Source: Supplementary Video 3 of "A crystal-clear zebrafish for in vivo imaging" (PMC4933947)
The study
The authors combine three pigmentation mutations (nacre, albino, roy orbison) in one zebrafish line, called crystal, and test its use for imaging in living animals, including inside the eye.

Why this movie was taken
It tests two-photon functional imaging in the intact retina. A 4-day-old crystal Tg(elavl3:GCaMP6f) larva is paralysed and held in agarose with one eye facing a screen. Neurons express the calcium sensor GCaMP6f (brighter when calcium rises); the paper says amacrine and ganglion cells are recorded. Top: GCaMP6f fluorescence. Bottom: ΔF/F0, the change relative to baseline, of the same field. Gratings moving in 12 directions are each shown once for 6 s, with 10 s between, plus a 6 s blank screen. The caption, cut off in our copy, seems to say that motion direction is marked. Images were acquired at 4 Hz, 0.248 µm per pixel (field about 127 × 63 µm); no scale bar seen. Printed clock, read as min:s, 00:00 to 03:35.

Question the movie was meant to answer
Does the calcium signal in the retina change during the experiment, and if so where, and when relative to the visual stimuli?

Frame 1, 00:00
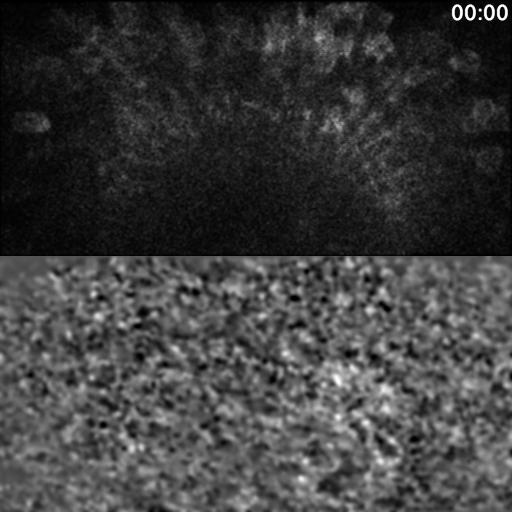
The inner retina of this living larva is close to rest, with no clear calcium response yet. Photoreceptors signal through bipolar cells to amacrine and ganglion cells, which meet in the synaptic inner plexiform layer. Amacrine cells shape these signals, largely by inhibition, and ganglion cells carry the result to the brain. In other vertebrate retinas, asymmetric amacrine inhibition makes some ganglion cells direction-selective. When these neurons depolarise, calcium enters through voltage-gated channels and GCaMP6f brightens within a fraction of a second, then decays more slowly, so it reports spiking and synaptic drive indirectly. The twelve gratings ask which cells and processes respond to motion, and each direction is shown only once.

At rest, several cell bodies at the sides and upper part of the field show dim rims around darker centres, as expected if the sensor is mostly kept out of the nucleus. The diffuse, textured signal between them is probably neuropil, though the layers cannot be assigned with confidence here. Brightness partly reflects sensor amount, so the brighter cells need not be more active. ΔF/F0 is mostly fine mottling; a slightly raised patch and faint rings lie toward one side, but photon noise over dim tissue could produce them. No motion direction is marked, so this probably precedes the first grating.

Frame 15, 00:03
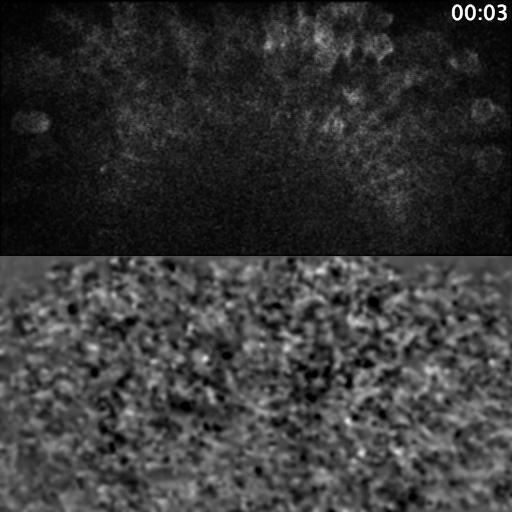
The inner retina stays near rest over these three seconds, with no calcium rise that holds in any cell or spreads through the neuropil. The same cell bodies keep their positions and dim rims, so the paralysed eye is steady and later ΔF/F0 changes are less likely to be movement. The raised patch noted at the start is gone within a second, but it was probably not only photon noise: the arch and flank neuropil beneath it was about 8% brighter in fluorescence at the first instant, while the bright upper cell bodies were not. The tail of a brief synaptic event would look like this. The retina may also have responded as the imaging laser came on, though that is a guess. Other small bright and dark spots come and go like noise.

No coordinated activity crosses the field. In zebrafish, bipolar-cell waves usually occur between 66 and 84 hours, and ganglion cells recorded at 3.5 to 6 days showed none (PMC5025778), so a quiet background at 4 days fits, but three seconds is too short to rule waves out. With no direction marked, this is probably the pre-stimulus baseline, in which amacrine and ganglion cells receive little changing drive from bipolar cells.

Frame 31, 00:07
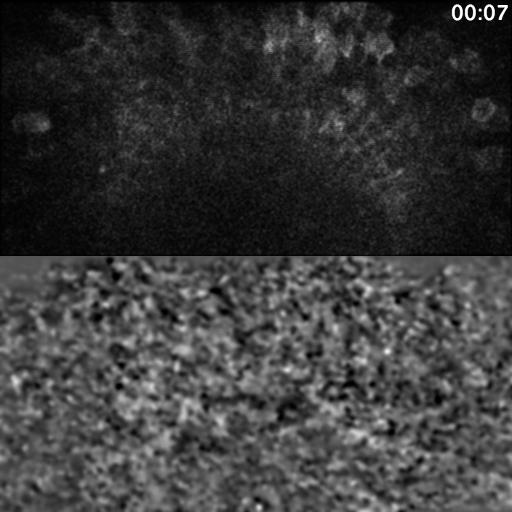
The inner retina is still at baseline: no amacrine or ganglion cell body shows a sustained calcium rise, and the neuropil does not brighten together. A few rims on one side look slightly crisper at the end, but ΔF/F0 shows no clear matching rise, so photon noise or a tiny focus shift explains this better than firing.

The only coherent hint is a brief dip in the neuropil beneath the brighter cell bodies. It deepens over roughly half a second near 00:06 to 00:07 and has largely faded by the end. Less tonic release from bipolar cells, or stronger amacrine inhibition, could lower calcium in these processes. However, noise is amplified where F0 is low, and a smaller dark patch lay nearby at 00:03, so I would not call it a response.

With no direction marked, nothing ties the dip to a stimulus. About seven seconds of quiet now give a baseline against which a grating response should stand out.

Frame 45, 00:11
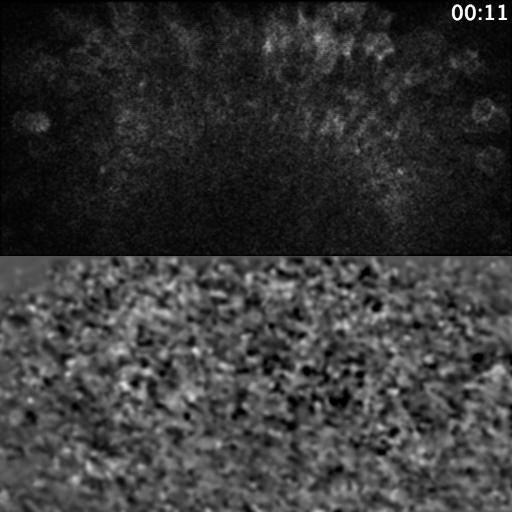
The inner retina remains near baseline: no amacrine or ganglion cell body shows a calcium rise that lasts, and the neuropil does not brighten as a whole. The dip noted at 00:07 is gone within a second, which weakens the idea of stronger inhibition and favours noise.

The best candidate for activity is a small patch of central neuropil that rises in ΔF/F0 at about 00:10. Its fluorescence is only slightly higher, within what resting noise produces, and it fades in under a second. A brief burst of bipolar input could do this, but one short flicker does not establish it. A slower change is clearer: the arch neuropil has dimmed by about 8% since the start, while the bright upper cell bodies and one flank have not. Uniform bleaching would not spare them. Calcium settling after the imaging laser came on, or a slow focus drift, are the likelier causes.

At 00:11 a cell on the far side gains a brighter patch beside a dark spot, and its rim looks different; a small shift or focus change could produce that pairing without calcium entry. Neither a direction nor a blank trial is marked, so this is still baseline.

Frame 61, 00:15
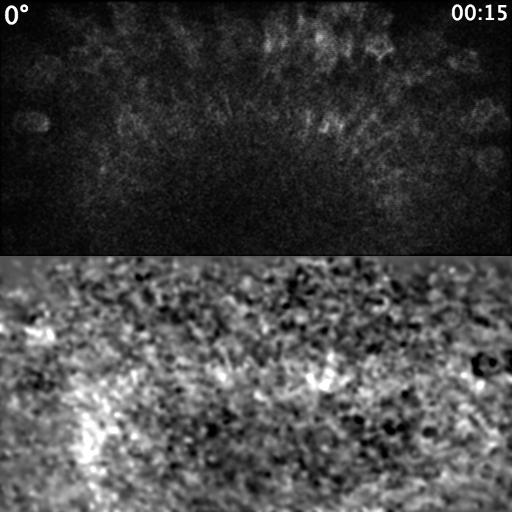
The first grating has started (0° is now marked), and the inner retina gives its first calcium response that clearly exceeds the baseline. Until 00:13 ΔF/F0 was only mottled. Within about half a second of the mark, at 00:14, neuropil on one flank (the first flank from here on) brightens by about a quarter, and by 00:15 patches rise along an arched band across the centre. Bipolar cells driven by the moving bars are probably releasing glutamate onto amacrine and ganglion cell processes there, opening calcium-permeable channels. The band is probably part of the inner plexiform layer. The bright upper cell bodies do not change, so stray screen light, which should add to everything, is not the cause.

One dim cell body beyond the first flank brightens by about 30% at 00:15, probably as it depolarises. Beyond the opposite flank, a bright and a dark ΔF/F0 spot lie side by side. The bright one sits on dim tissue just beside a rimmed cell, where fluorescence is also up by about a quarter, so a second cell may be responding. The dark one lies over the rimmed cell, where a small focus shift is likelier than inhibition. The neuropil could be responding to the grating's onset or contrast, so direction selectivity is not shown.

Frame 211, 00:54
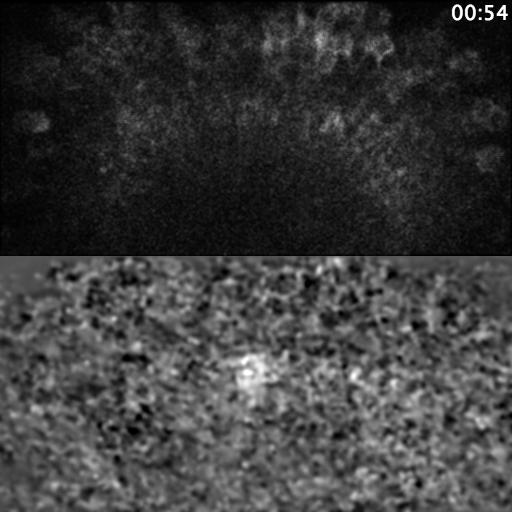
The inner retina finishes its 0° response, then responds to 30° and 60°, returning close to baseline between them. At 0° the neuropil stays raised until the mark goes at 00:20. The cell beyond the first flank peaks at 00:15 and declines while the bars still move, whereas the dim cell beyond the opposite flank builds to about 50% above rest near 00:19.

The 30° grating, marked from 00:29 to 00:36, gives the broadest response so far. The first flank gains about 20% and the opposite end of the arch rises within a second, while central arch neuropil builds over several seconds, as expected if bipolar inputs with different delays or receptive fields are recruited. The cell beyond the opposite flank brightens again; the other stays silent. At 60°, from 00:45 to 00:52, the arch and flanks rise again, with only a modest signal in the opposite cell and none in the first. Three responses tied to gratings make visual drive by bipolar cells convincing.

At 00:54, with no grating, central neuropil brightens for about a second in a patch 8 to 10 µm across, with weaker patches along the arch. The fluorescence itself rises well beyond noise, so this is probably synaptic activity, spontaneous or a delayed offset response.

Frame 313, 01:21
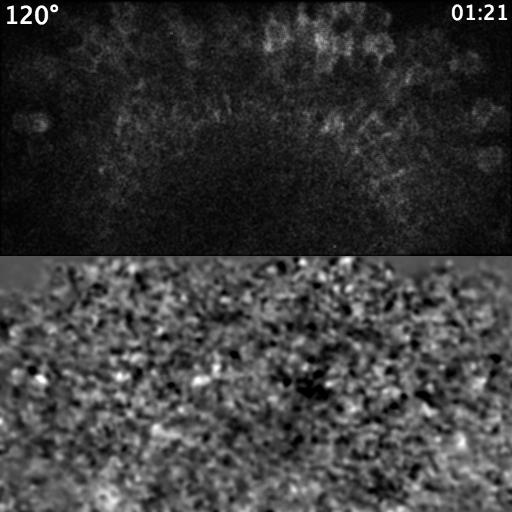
The inner retina responds to 90° with neuropil and a strong cell-body signal, then to 120° mainly in neuropil. Under 90°, marked from 01:01 to 01:08, the first flank and the arch rise and stay raised, most visibly beside a bright structure on the arch, so bipolar input is probably driving many amacrine and ganglion cell processes at once. The dim cell beyond the first flank, silent at 30° and 60°, jumps by about 85% within roughly a second of the mark. It has fallen by half by 01:07, although the bars still move. This is a transient response: calcium entry probably stops early through adaptation or inhibition, while the neuropil keeps receiving input. By 01:09 most neuropil is close to rest.

A short streak on one flank at 01:13 is gone by 01:15 and may be spontaneous. When 120° begins at 01:17, ΔF/F0 shows only scattered patches, but fluorescence of the first flank again rises by about 15% and the central arch by about 10%, close to the 90° response. This ΔF/F0 panel understates the change here, so reading the trial as weak, or as inhibition, is not safe. The first cell stays silent, whereas the one beyond the opposite flank brightens by about 20%. The two cells therefore behave differently, but one trial per direction cannot establish tuning.

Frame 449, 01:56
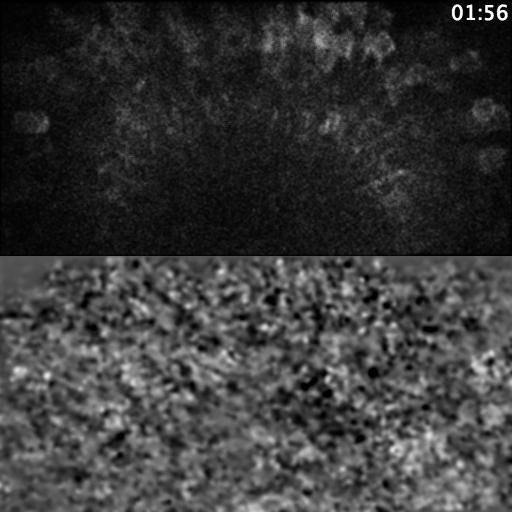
The inner retina ignores the start of the blank trial and responds again to 150°, which is the clearest control in the movie so far. The 120° response ends around 01:25. From 01:33 to 01:40 the screen is marked null, and for the first five seconds no neuropil or cell body rises, so the earlier responses needed the grating and not just the trial's start. As the blank ends, at 01:39 to 01:41, neuropil on the arch and on the flank opposite the first one rises by 6 to 9% for about two seconds; the first flank does not. A change of the screen at the end of the trial could drive this, though spontaneous activity is possible.

The 150° grating starts at 01:48, and the first flank rises within a second and holds about 15% above rest. The arch beside the bright structure peaks later, near 01:52 to 01:54, as different inputs are probably recruited. The cell beyond the opposite flank brightens by 30 to 40% and remains raised at 01:56 as the mark goes, outlasting a brief sensor decay, so its calcium entry probably continued through the grating. The cell that answered 90° stays silent. Sustained and transient neurons thus seem to share this field.

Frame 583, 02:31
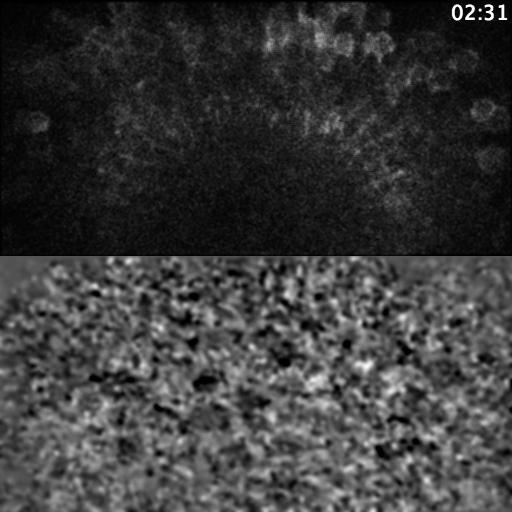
The inner retina responds to 180° mainly on the first flank, then to 210° more broadly. During 180°, marked from 02:04 to 02:12, first-flank fluorescence climbs to about 35% above rest near 02:08, while the arch rises by only about 5% or less on average. Bipolar drive is therefore probably concentrated in a small patch of processes, and it builds over seconds, perhaps as bars reach it or as calcium accumulates. The flank relaxes within a few seconds of the end.

At 210°, from 02:20 to 02:28, both flanks and parts of the arch begin to rise within about a second. The first flank holds nearly 20% above rest, although ΔF/F0 looks mottled and shows sites brightening in turn; its display contrast drops briefly at 02:21 and again near 02:30, so the apparent order is unreliable. The cell beyond the first flank brightens by nearly 40% at 02:21 and halves within a second or so, whereas the cell beyond the opposite flank builds to nearly 50% by 02:26. These are probably a transient and a more sustained neuron receiving the same stimulus. Neuropil on the opposite flank peaks near 02:26, about six seconds after the start, which could be the last bars or a response to the grating stopping. By 02:31 the tissue is almost at baseline.

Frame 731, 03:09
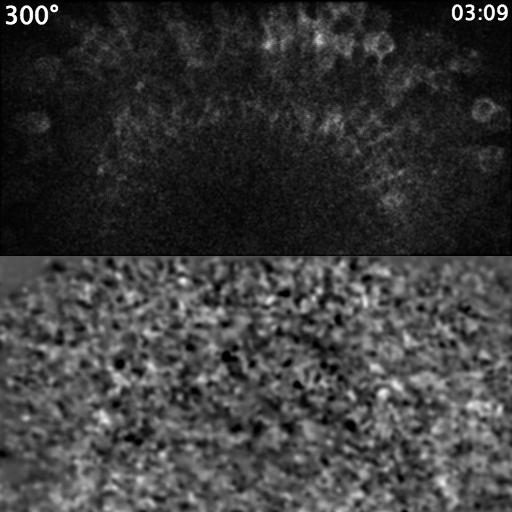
The inner retina responds to 240° with neuropil alone, then to 270° with neuropil and a strong cell-body transient. During 240°, marked from 02:36 to 02:44, the first flank rises by about 17% and the adjoining arch by about 8%, but the arch beside the bright structure barely changes and neither responsive cell clearly joins in. Local bipolar drive, or amacrine inhibition of some processes, could give this uneven pattern.

At 270°, from 02:52, the dim cell beyond the first flank, roughly 6 µm across, brightens by about 80% at 02:54. This is the same cell that jumped at 90°, and the two responses are about equally large. It falls by half near 02:57 but is still above rest when the mark goes at 03:00, with the slow decline expected if calcium clearance or a little continuing entry outlasts the initial depolarisation. The first-flank neuropil stays raised through the grating, so it is not simply following this cell. The opposite flank peaks near 02:58, again about six seconds after the start.

90° and 270° are opposite directions of one axis, so the cell may prefer an orientation, but its brief response could equally mark grating onset, and each direction has one trial. From 03:02 to 03:07 the tissue is near baseline. By 03:09, with 300° on, the first flank is rising again.

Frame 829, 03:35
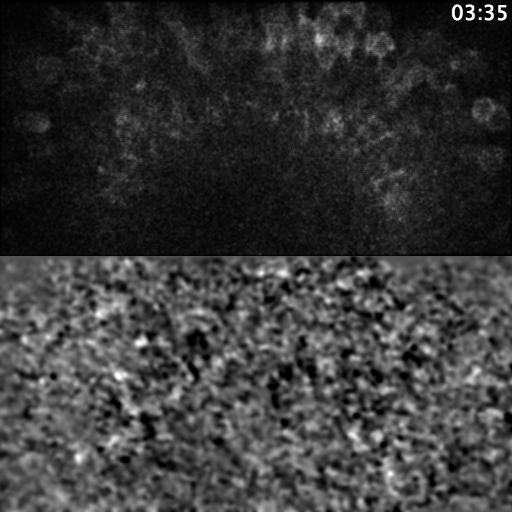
The inner retina responds to both remaining gratings, 300° and 330°, with smaller neuropil rises than at first, then returns close to baseline. Under 300°, until 03:15, the first flank averages about 11% above rest, the arch rises a little, and the cell beyond the opposite flank brightens late, near 03:13. The broad faint rise of ΔF/F0 at 03:23 comes within half a second of the 330° mark, so it may already be grating onset, although one brief rise could be spontaneous.

Under 330° the cell beyond the first flank brightens by about 60% at 03:25 and halves within two seconds or so, repeating its transient behaviour. ΔF/F0 nearly hides this and the first-flank response, but fluorescence of that flank rises by about 9% from the start. The panel's brief flattening at 03:25 is a display change, not recovery. Arch and opposite-flank neuropil are strongest near 03:29 to 03:31, late in the grating, as bipolar drive builds or as the bars stop. Most of this has faded by 03:35, consistent with calcium clearance and sensor decay.

The decline of the first-flank response from over 20% to about 9% across the movie suggests adaptation, though focus drifts slowly throughout. Calcium rises accompany all twelve gratings, in neuropil and a few cell bodies. Single trials establish visual responsiveness, not direction selectivity.

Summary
The inner retina turns moving bars into synaptic activity. Photoreceptors drive bipolar cells, which excite amacrine and ganglion cells, and GCaMP6f reports the resulting calcium. The tissue stays near baseline until about 00:14, when 0° raises calcium in flank neuropil and an arched band, probably inner plexiform layer. This then repeats about every 16 s with every grating: neuropil rises within roughly a second, stays raised for the whole grating, and falls by about half in the second or so after the mark goes. The first flank gains 9 to 22% in fluorescence each time, with a gradual decline across the movie that adaptation or slow focus drift could explain.

Sites differ between gratings. Response is broadest at 30°, concentrated on the first flank at 180°, and nearly absent from one part of the arch at 240°. Two dim cell bodies respond clearly. One, beyond the first flank, gives brief transients at 0°, 90°, 210°, 270° and 330°. The other, beyond the opposite flank, gives longer responses, largest at 0°, 30°, 150° and 210°.

The ΔF/F0 panel understates some trials, notably 120°, 210°, 240° and 330°, where fluorescence still rises clearly. Dark stripes late in the kymograph do not mark a sudden shift: focus drifts slowly throughout.

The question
Yes, calcium changes during the experiment, in neuropil of the arch and flanks and in a few cell bodies, and in step with the stimuli. All twelve gratings evoke a rise. The blank, marked null from 01:33 to 01:40, changes the first flank by less than 1% and evokes nothing elsewhere during its first five seconds. The bright upper cell bodies stay within 1% of rest during every grating, so brightness is not activity, and stray screen light, which should add to everything, is not the cause. Visual responsiveness is answered clearly. Whether each active cell is amacrine or ganglion is not answered, and direction selectivity is not, because each direction appears once. Response patterns for opposite directions were not clearly alike across the neuropil.

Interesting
First, the cell beyond the first flank responds most at 90° and 270° (about 80 to 85%), opposite directions of one axis, and not clearly at 30°, 60°, 120°, 150°, 180°, 240° or 300°. It peaks in one to two seconds and declines while the bars still move. Orientation preference is one explanation; orientation-selective amacrine and ganglion cells are known in larval zebrafish (PMC4963213). Confidence is low, because it also responds at 0°, 210° and 330°. Repeated, randomised gratings at several phases, plus static gratings, would test it.

Second, neuropil often peaks again about six seconds after a grating starts, for example near 02:26, 02:42, 02:58 and 03:13, and parts of the arch and the opposite flank rise by 6 to 9% as the blank ends, at 01:39 to 01:41. This may be a response to the screen changing at the end of a trial, perhaps through OFF bipolar cells. Confidence is moderate for the peak and low for its cause. Varying stimulus duration while logging the screen would separate it from the last bars.

Third, central neuropil brightens at 00:54 without a grating, in a patch 8 to 10 µm across with weaker patches along the arch, for about a second. It may be spontaneous or a delayed offset response. I am moderately confident it is neural, as the fluorescence rise far exceeds resting noise. Long recordings in darkness and repeated offsets, with glutamate imaging, would distinguish them.

